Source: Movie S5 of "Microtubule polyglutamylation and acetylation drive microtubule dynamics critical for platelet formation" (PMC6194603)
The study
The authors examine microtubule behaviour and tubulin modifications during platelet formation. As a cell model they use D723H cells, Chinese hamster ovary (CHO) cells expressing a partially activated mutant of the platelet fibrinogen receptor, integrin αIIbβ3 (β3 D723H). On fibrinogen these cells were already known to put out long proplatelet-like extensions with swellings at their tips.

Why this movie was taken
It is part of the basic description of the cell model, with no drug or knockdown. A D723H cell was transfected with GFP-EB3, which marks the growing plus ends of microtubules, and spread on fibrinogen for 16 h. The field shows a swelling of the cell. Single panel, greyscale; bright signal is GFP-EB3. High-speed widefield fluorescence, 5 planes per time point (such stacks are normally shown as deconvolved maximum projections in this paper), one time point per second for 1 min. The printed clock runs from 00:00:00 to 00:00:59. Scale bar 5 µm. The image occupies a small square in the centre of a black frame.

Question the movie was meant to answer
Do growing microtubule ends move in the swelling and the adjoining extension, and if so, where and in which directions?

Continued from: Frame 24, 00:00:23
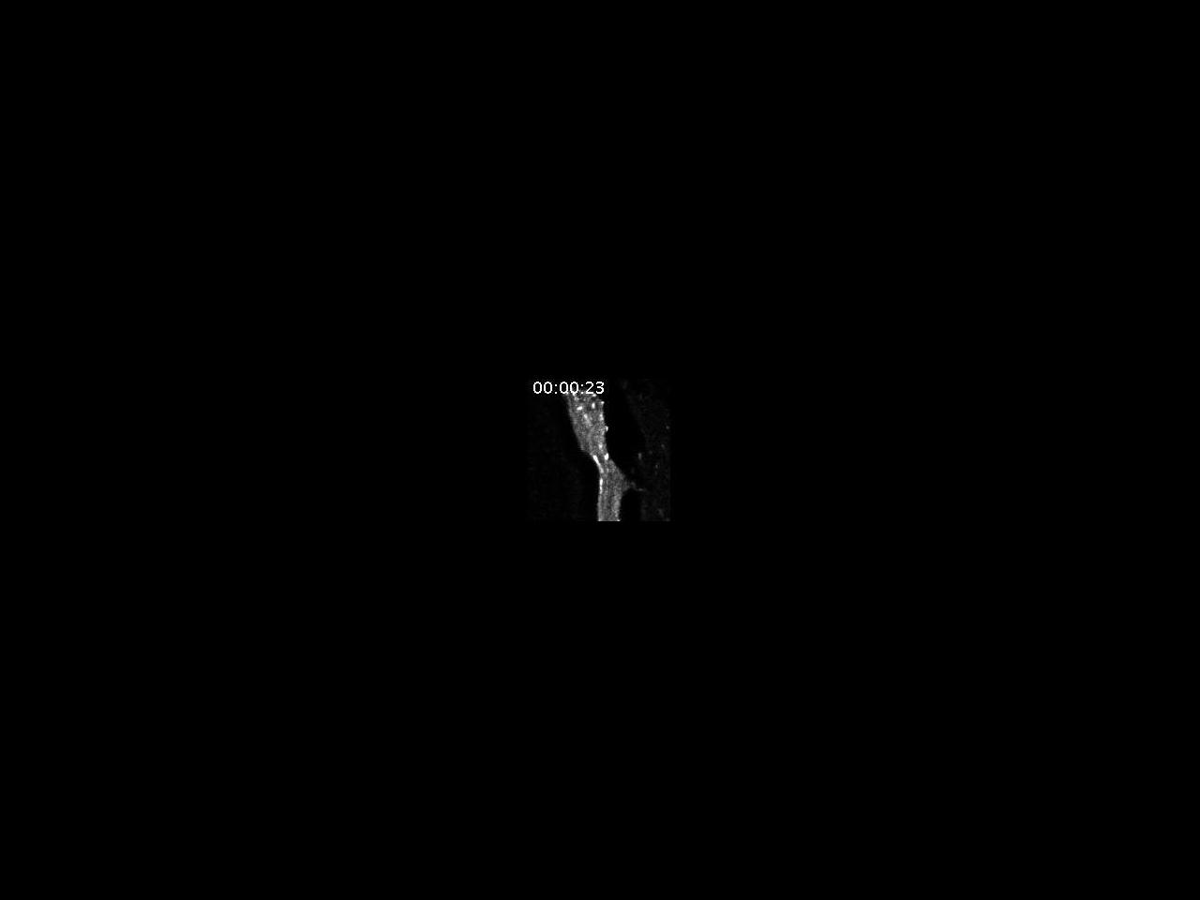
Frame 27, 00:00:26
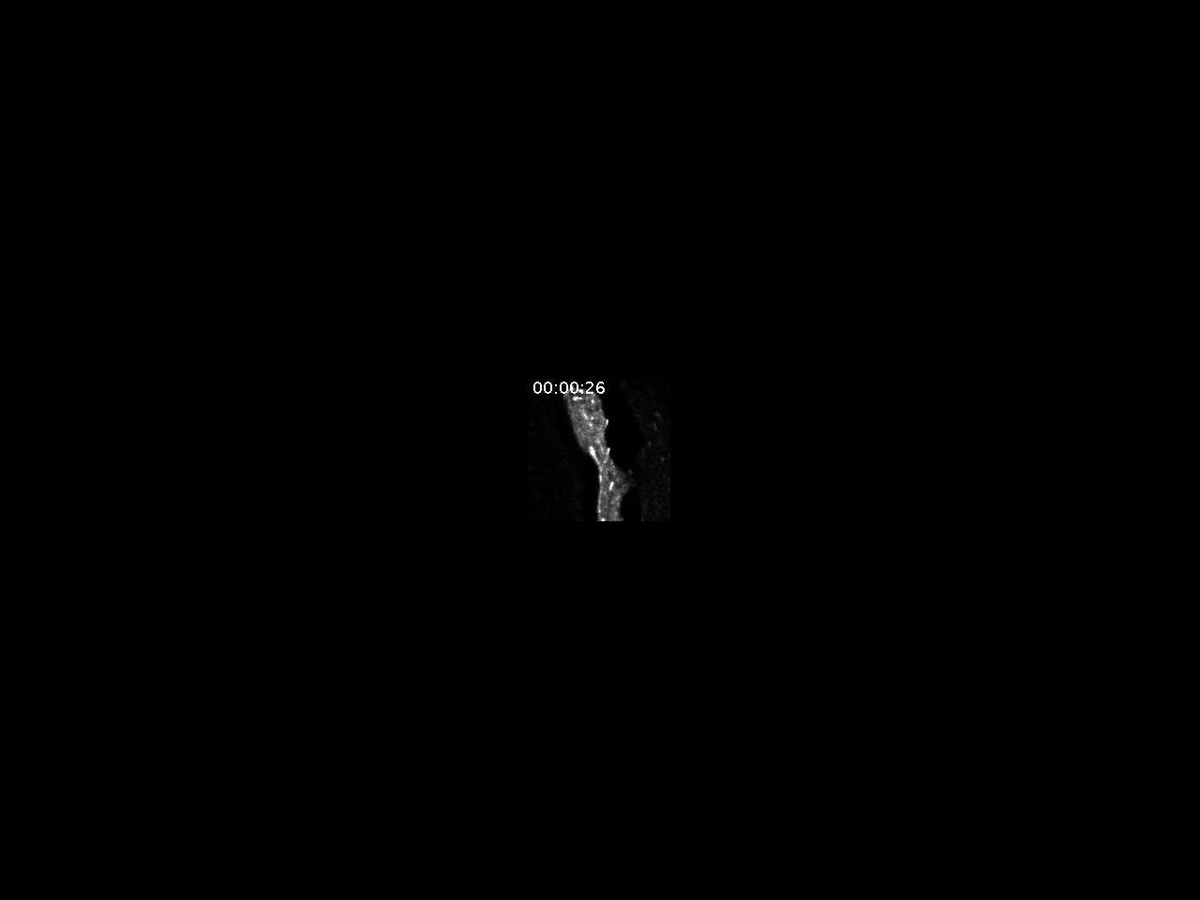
Incoming microtubules keep growing along both neck edges, and the swelling's margin itself now acts as a route. The EB3 spot in the opposite-margin bump advances steadily, about 0.5 µm in three seconds, and lengthens along the edge. The bump, about 0.2 µm high, travels with it, so I now favour a growing end pushing out the membrane over the stationary bleb I considered earlier. At the neck, the crowded streak's tip recovers to nearly 0.2 µm/s, while the end on the opposite edge gains about 0.4 µm.

Near the far end, a comet moves toward the side margin, then a bright signal lies crosswise for two seconds. One end may be turning along the cortex, but separate ends could overlap, so a coil remains unproven. Two more EB3 spots at the clock-covered tip stay put.

In mid-swelling, a comet stalls and spots behind it stay put, probably paused or slow ends. A comet brightens and lengthens in the central shaft, perhaps renewed growth or an end entering focus; it edges toward the neck. The side spike's thread disappears, by retraction or defocus.

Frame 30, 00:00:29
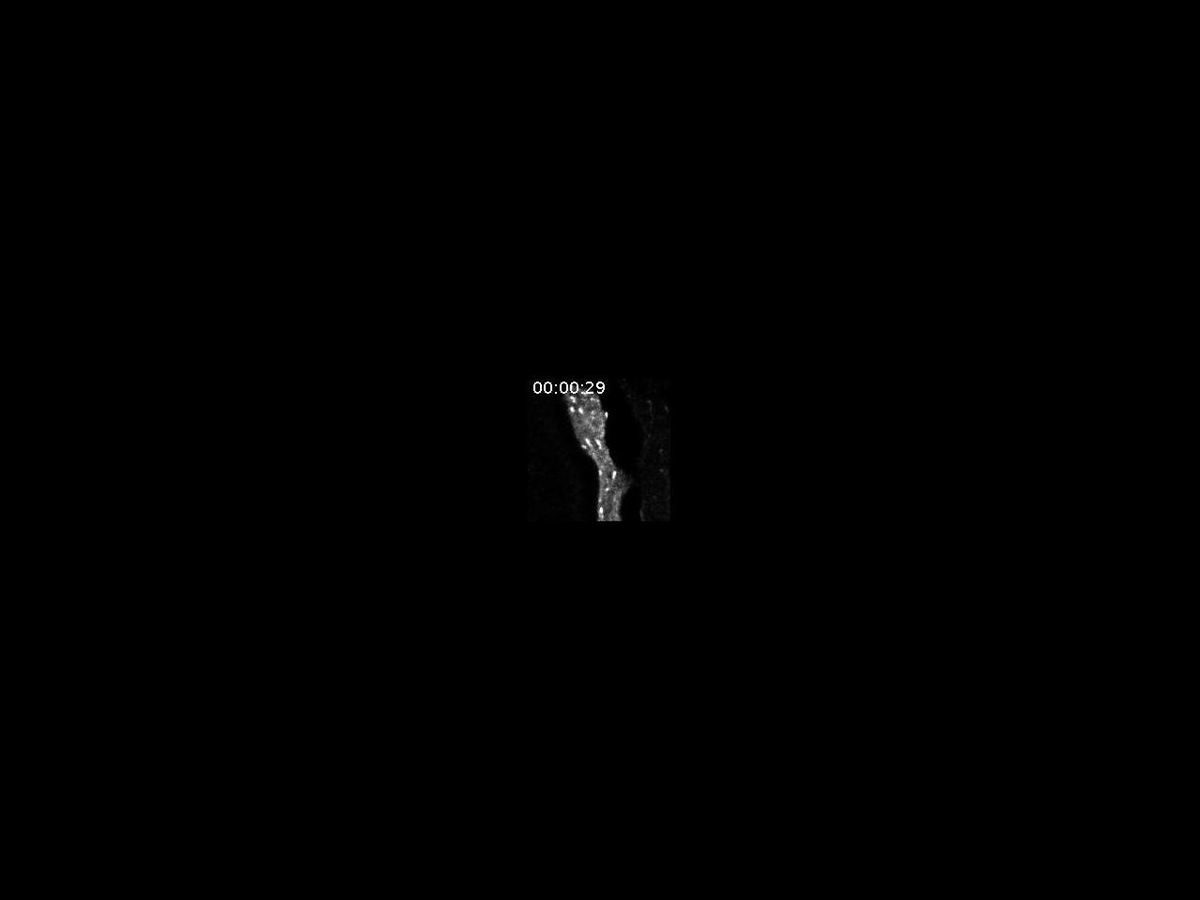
Microtubules arriving in the swelling now fan out as the neck widens. The crowded streak splits into two comets: one grows about 0.5 µm straight inward, while the other diverges to the shoulder. This supports several ends having shared that narrow path. A third comet emerges between the neck's edges and advances alongside them, whereas the end on the opposite edge dims and vanishes, consistent with pausing, catastrophe or loss of focus.

The shaft keeps supplying growing ends. Its central comet gains about 0.7 µm, confirming neckward growth, and another enters from the field edge at nearly 0.2 µm/s.

The margin bump and its EB3 signal travel together another 0.4 µm, strengthening the case for an end deforming the membrane as it follows the cortex. The mid-swelling comet resumes growth, so it had paused rather than collapsed, while neighbouring spots fade. The crosswise far-end signal shifts sideways and breaks into a tilted pair, which fits overlapping ends better than one turning end; no clear neckward run or marginal coil appears.

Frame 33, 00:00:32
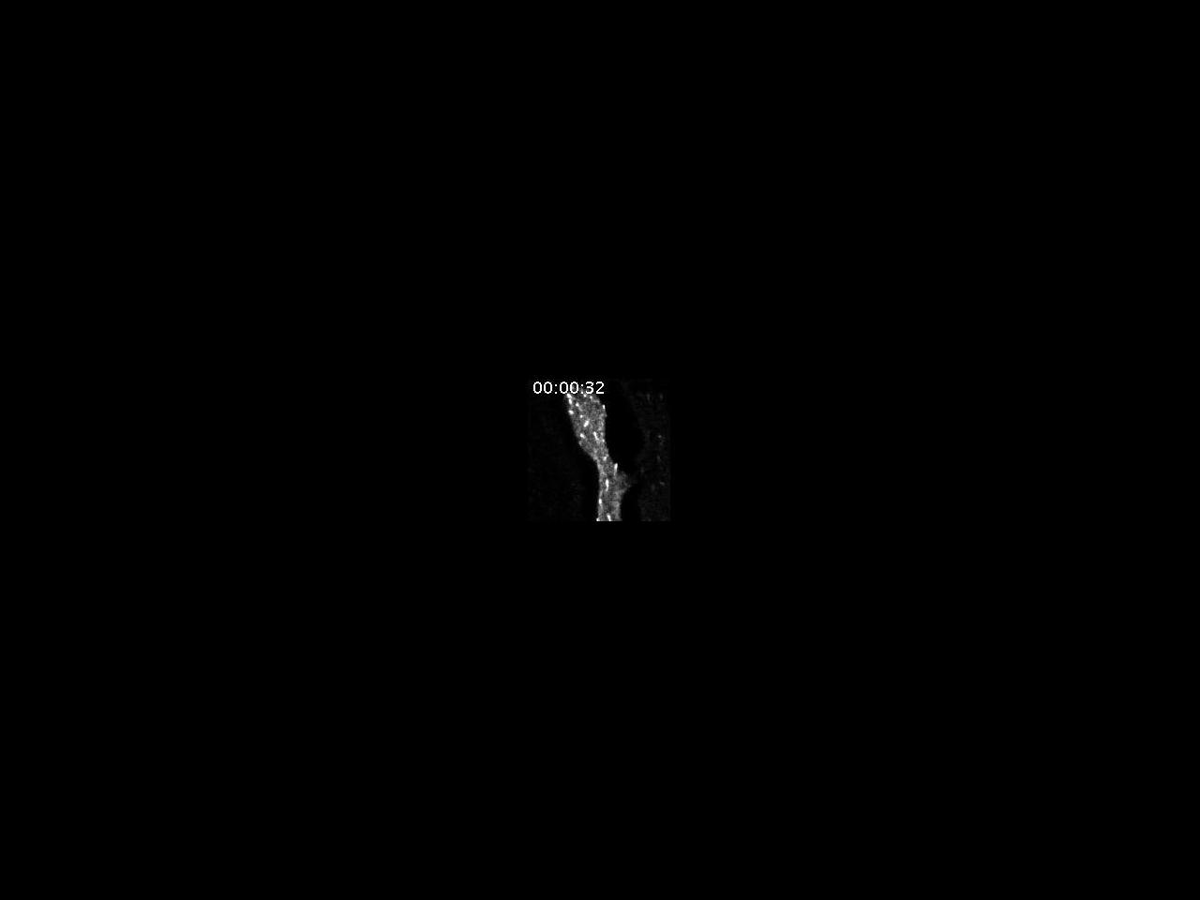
Microtubules keep growing from shaft to swelling, and the margin offers a working track. The end in the opposite-margin bump advances about 0.5 µm along the cortex, while its EB3 signal lengthens and briefly splits in two. The leading part continues and the trailing part fades, suggesting two ends or slowly cleared EB3. The edge now lies nearly smooth against the comet, so the membrane deformation travelled with the end and then relaxed.

The two ends that entered from the neck diverge slightly and gain about 0.5 µm each; their shoulder companion creeps and dims, probably stalling at the cortex. In the shaft, three comets advance at roughly 0.15–0.2 µm/s. The one beside the side spike now presses along the neck's edge, and further ends enter from the field edge.

In mid-swelling, a bright comet appears abruptly, tilted across its neighbours, perhaps by renewed growth or entry into focus. It barely moves, so its direction is open. No end clearly heads back neckward.

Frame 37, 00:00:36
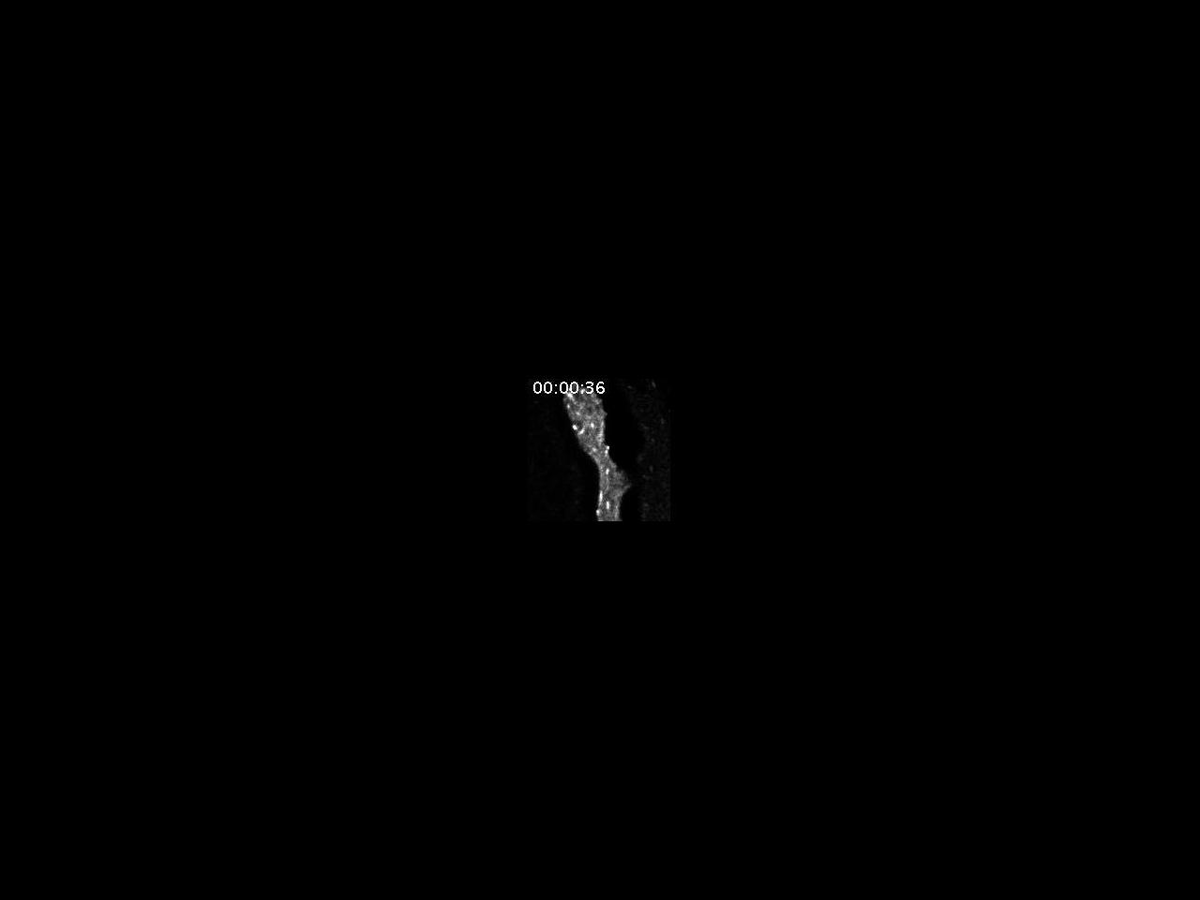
A microtubule in the swelling is now growing back toward the neck, the clearest opposing growth so far. The tilted mid-swelling comet, whose direction I had left open, advances about 0.65 µm obliquely neckward and toward the side margin. It stretches a tail behind its brighter leading end, as a moving EB3 cap should, and then bends near that margin. Meanwhile, one of the ends that came in through the neck reaches that margin and grows about 0.8 µm the other way, so antiparallel growth coexists here. The reversed microtubule may have looped round at the far end or arisen within the swelling. Its origin was not seen, so a marginal coil remains unproven.

The main stream continues: central shaft comets advance at about 0.2 µm/s, and far-end comets again line up on the oblique track. One end follows the neck's edge into the swelling, where a small bump forms beside it, perhaps another membrane deformation by a growing end. The comets beside the side spike and on the opposite margin fade, by pausing, catastrophe or defocus.

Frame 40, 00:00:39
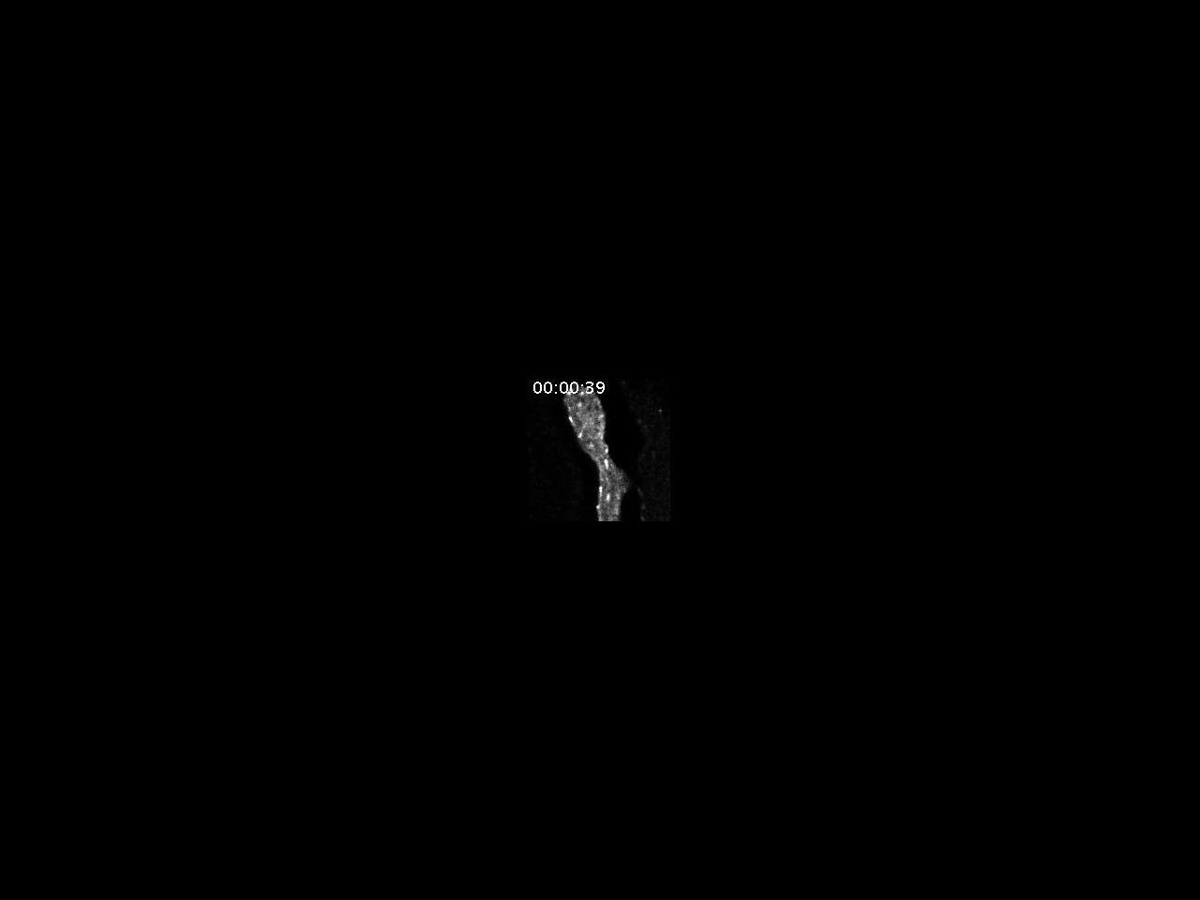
The microtubule growing toward the neck keeps doing so, but slows as it meets the swelling's side margin. Its leading end gains only about 0.3 µm in three seconds while its tail swings from oblique to nearly parallel with the edge, as if the cortex is bending it into line. Meanwhile the end on that margin runs about 0.7 µm away from the neck with a lengthening tail. The two briefly form a V, but their separate EB3 caps show two antiparallel microtubules, not one hairpin. A mixed-polarity margin is compatible with a coil but does not prove one.

Inflow persists: the foremost central comet grows about 0.6 µm into the neck, another follows at nearly the same speed, and a shaft-edge comet advances a little more slowly. At the neck bump, the leading signal fades almost in place, so that end probably stalled against the membrane. A mid-swelling comet also stalls and disappears. On the opposite margin, EB3 appears in a small bump, then just inside it, too briefly to assign a direction.

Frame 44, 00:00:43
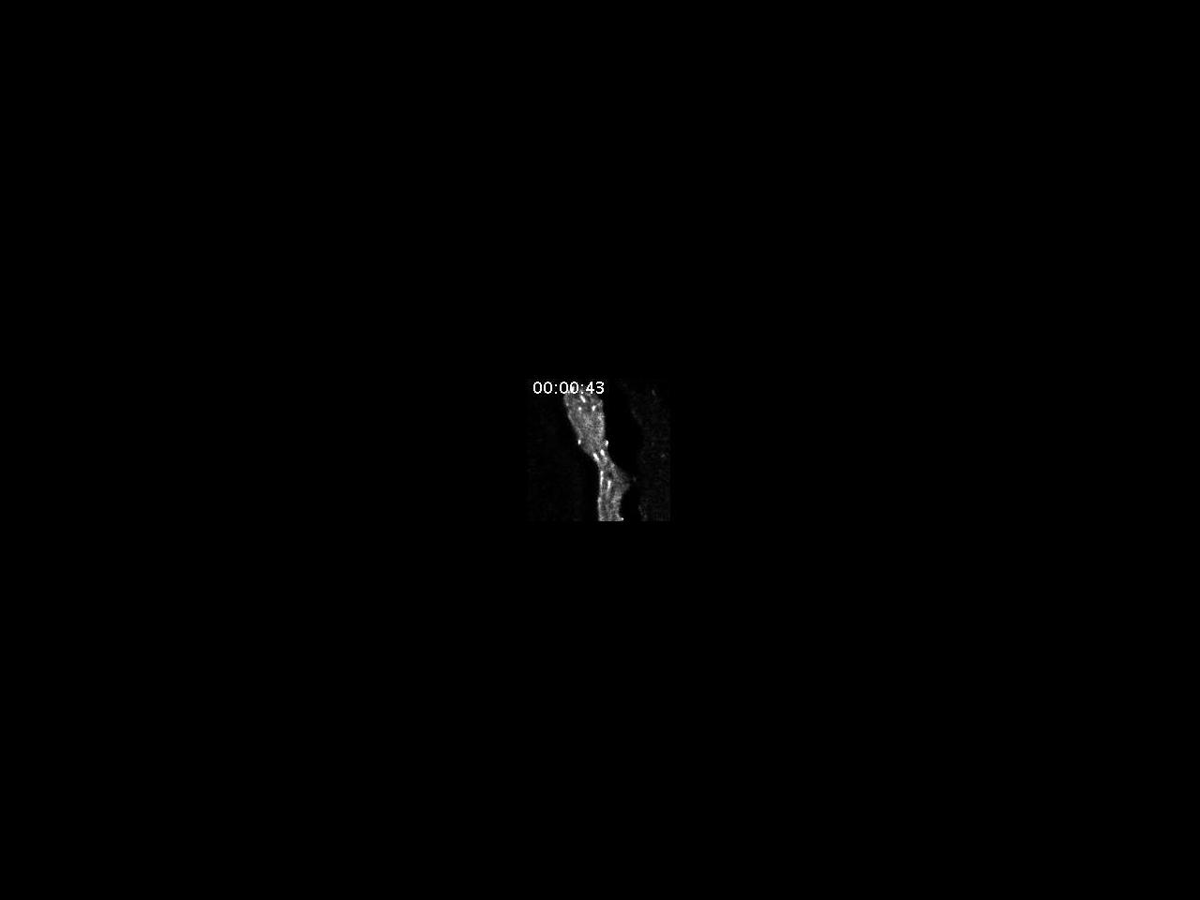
Microtubules keep entering the swelling, and the bump beside the neck shows one deforming the membrane as it grows. Its EB3 signal strengthens and moves about 0.5 µm away from the neck in four seconds, with the bump travelling along, so I was wrong that this end had stalled for good. On the facing margin, the reversed microtubule continues neckward at only about 0.1 µm/s. Its tail shortens and the compact cap bulges at the edge, fitting slow growth against a resisting cortex. Its antiparallel neighbour slows and fades, by pausing, catastrophe or defocus.

In the neck, the central comet gains about 0.8 µm; another appears across from it, direction unresolved. Central and edge shaft comets still feed inward at up to about 0.25 µm/s.

Several ends light up abruptly at the far end. One has a faint tail reaching the margin, but linking it to the earlier margin spot requires about 0.5 µm in one second, so separate ends or refocusing are likelier than a turn. A coil remains unproven.

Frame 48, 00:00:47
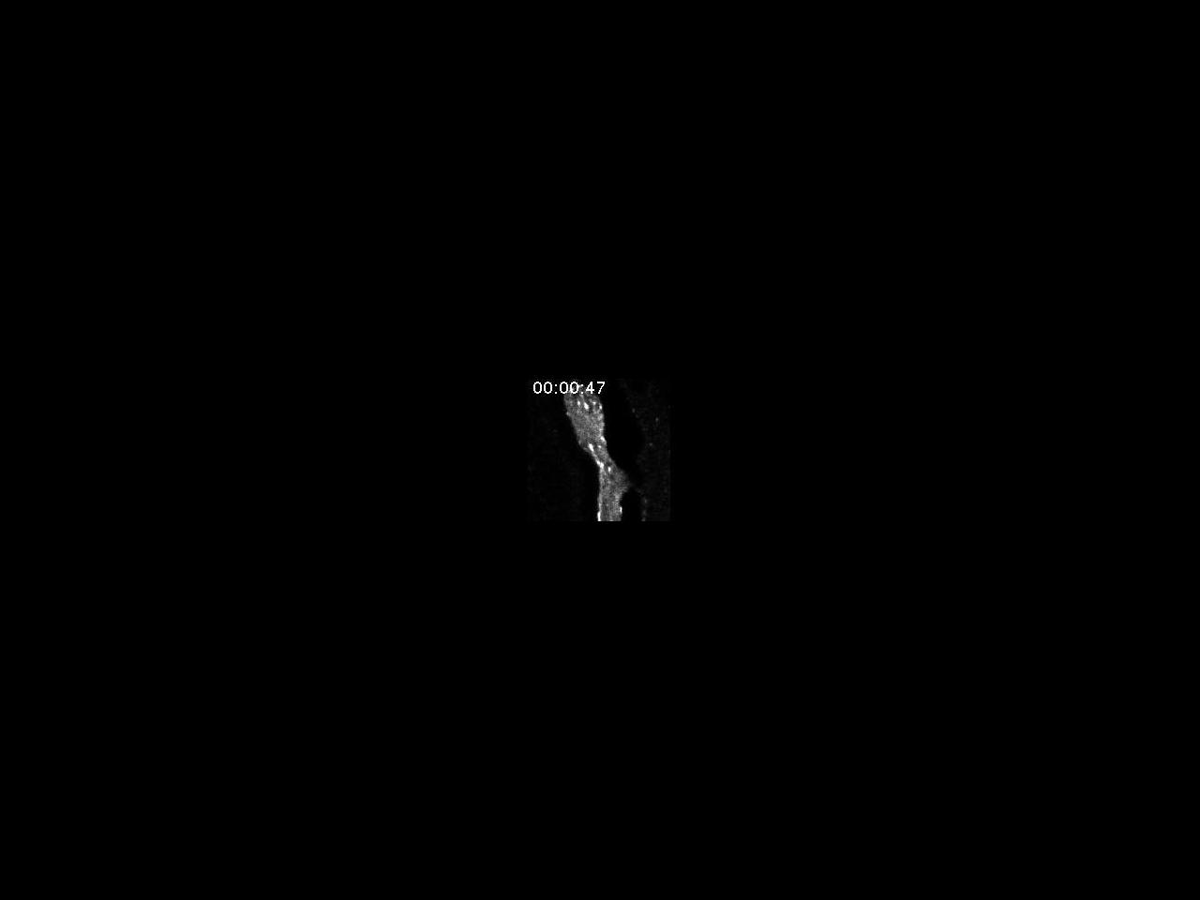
Microtubules of both orientations now grow past each other near the far end, a second clear case of mixed polarity in the swelling. One end advances steadily neckward through the interior, about 0.5 µm in four seconds, with its faint tail pointing back to the tip; beside it, another moves about 0.4 µm tipward. The neckward microtubule may have looped around the tip or started there, but its origin is unseen, so a coil remains unproven.

The far-end signal with the tail to the margin opens into a V, leaving one spot at the edge and another nearer the tip, so it was probably two overlapping ends. The earlier reversed end stops at the side margin and loses its EB3, consistent with pausing, catastrophe or defocus.

Inflow persists at 0.15–0.25 µm/s: one neck-edge end enters the swelling while a shaft-edge end follows the same path. The opposite bump flattens as its end moves on, and a similar comet-bearing bump travels up the lower shaft's edge, supporting growing ends as the cause.

